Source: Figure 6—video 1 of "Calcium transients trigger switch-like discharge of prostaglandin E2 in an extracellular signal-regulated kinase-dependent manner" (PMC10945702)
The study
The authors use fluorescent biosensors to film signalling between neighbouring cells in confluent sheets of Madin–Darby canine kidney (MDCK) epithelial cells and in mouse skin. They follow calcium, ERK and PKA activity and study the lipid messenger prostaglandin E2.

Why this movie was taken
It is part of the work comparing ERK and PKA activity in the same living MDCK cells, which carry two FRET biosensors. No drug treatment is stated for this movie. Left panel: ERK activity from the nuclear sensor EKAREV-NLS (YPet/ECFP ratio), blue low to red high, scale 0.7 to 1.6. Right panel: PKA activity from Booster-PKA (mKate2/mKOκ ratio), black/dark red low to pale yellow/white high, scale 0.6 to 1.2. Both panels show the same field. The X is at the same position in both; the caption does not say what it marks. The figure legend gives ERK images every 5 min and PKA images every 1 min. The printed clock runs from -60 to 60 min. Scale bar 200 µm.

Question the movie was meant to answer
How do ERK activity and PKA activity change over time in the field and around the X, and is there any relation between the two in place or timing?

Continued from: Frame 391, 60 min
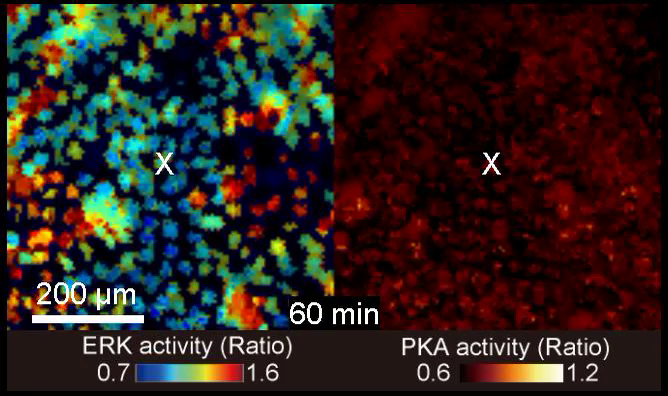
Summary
This confluent MDCK sheet signals in two ways: ERK activity passes slowly between neighbouring cells, and PKA activity arises in a sudden, wide burst. From -60 min an earlier ERK wave leaves on the right while another crosses from the left at about 3.5 µm per minute, reaching the X by -20 to -15 min. EGFR-ligand relay, known from other MDCK work (PMC8548211), probably drives it, with negative feedback quieting cells behind. PKA stays near its floor, with only faint elevation over ERK-active patches, until 0 min, when a disc of cells roughly 400 µm wide around the X switches on within one minute. It widens to about 510-550 µm at 1 min, creeps outward until 2 min, falls everywhere by 3 to 4 min and nears baseline by 10 to 13 min. This fits one brief release of a diffusible messenger, probably prostaglandin E2 raising cAMP through EP2/EP4, then dilution and phosphodiesterase action. ERK activity lasts about 35 to 45 minutes beside the X, fades by 28 min and continues rightward. Other ERK activations follow, including a further zone entering from the left, but no second burst appears by 60 min.

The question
The movie answers this partly. It shows the time courses clearly: ERK activity travels slowly and recurs, whereas PKA fires once and resets. It also shows a relation in place and timing: at -1 and 0 min the burst centres on cells inside the ERK-active band, 15 to 20 minutes after cells beside the X switched on. At -60 and 60 min, ERK is mostly low there and PKA quiet. However, ERK-active cells elsewhere produce no burst, and by 1 min high-ERK and low-ERK cells near the X reach the same PKA level. The updates from 3 to 13 min show no matching ERK rise or collapse; the ERK front advances little until 8 min, but part of it paused similarly before the burst. ERK may therefore permit release without being sufficient for it, as in other MDCK work where bursts follow calcium transients in high-ERK cells (PMC11496778). One event here cannot establish cause or exclude coincidence.

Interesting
PKA rises faintly, by a few hundredths in ratio, over patches where ERK is high: left of and above the X before the burst, below-right of it afterwards, and near the left edge at the end. The association is clear on averaging, but its meaning is uncertain: weak cAMP signalling, or a shape change carried by the wave. A phosphorylation-dead PKA sensor and MEK inhibition would separate these.

The large cluster lower-left of the X reaches less than half its neighbours' PKA rise at 0 and 1 min, although its ERK changes over the movie. Its nuclei overlap densely, so it may be piled up or domed, with poor ligand access or sensor reading, or it may lack receptors. Adding prostaglandin E2 or forskolin, with 3D imaging, would test this.

A cell-sized PKA signal at the left edge rises from about 28-30 min, as ERK rises around it, and fades between 50 and 58 min without recruiting neighbours. It could be cell-autonomous cAMP signalling or a ratio artefact; my confidence is low. A separate cAMP sensor would help.

The PKA patch expands quickly, then slows, and its rim still rises at 2 min while its centre has begun to fall. I am fairly confident this reflects a diluting messenger rather than regenerative relay. Faster imaging, and separate EP2/EP4 and gap-junction blockade, would test it.

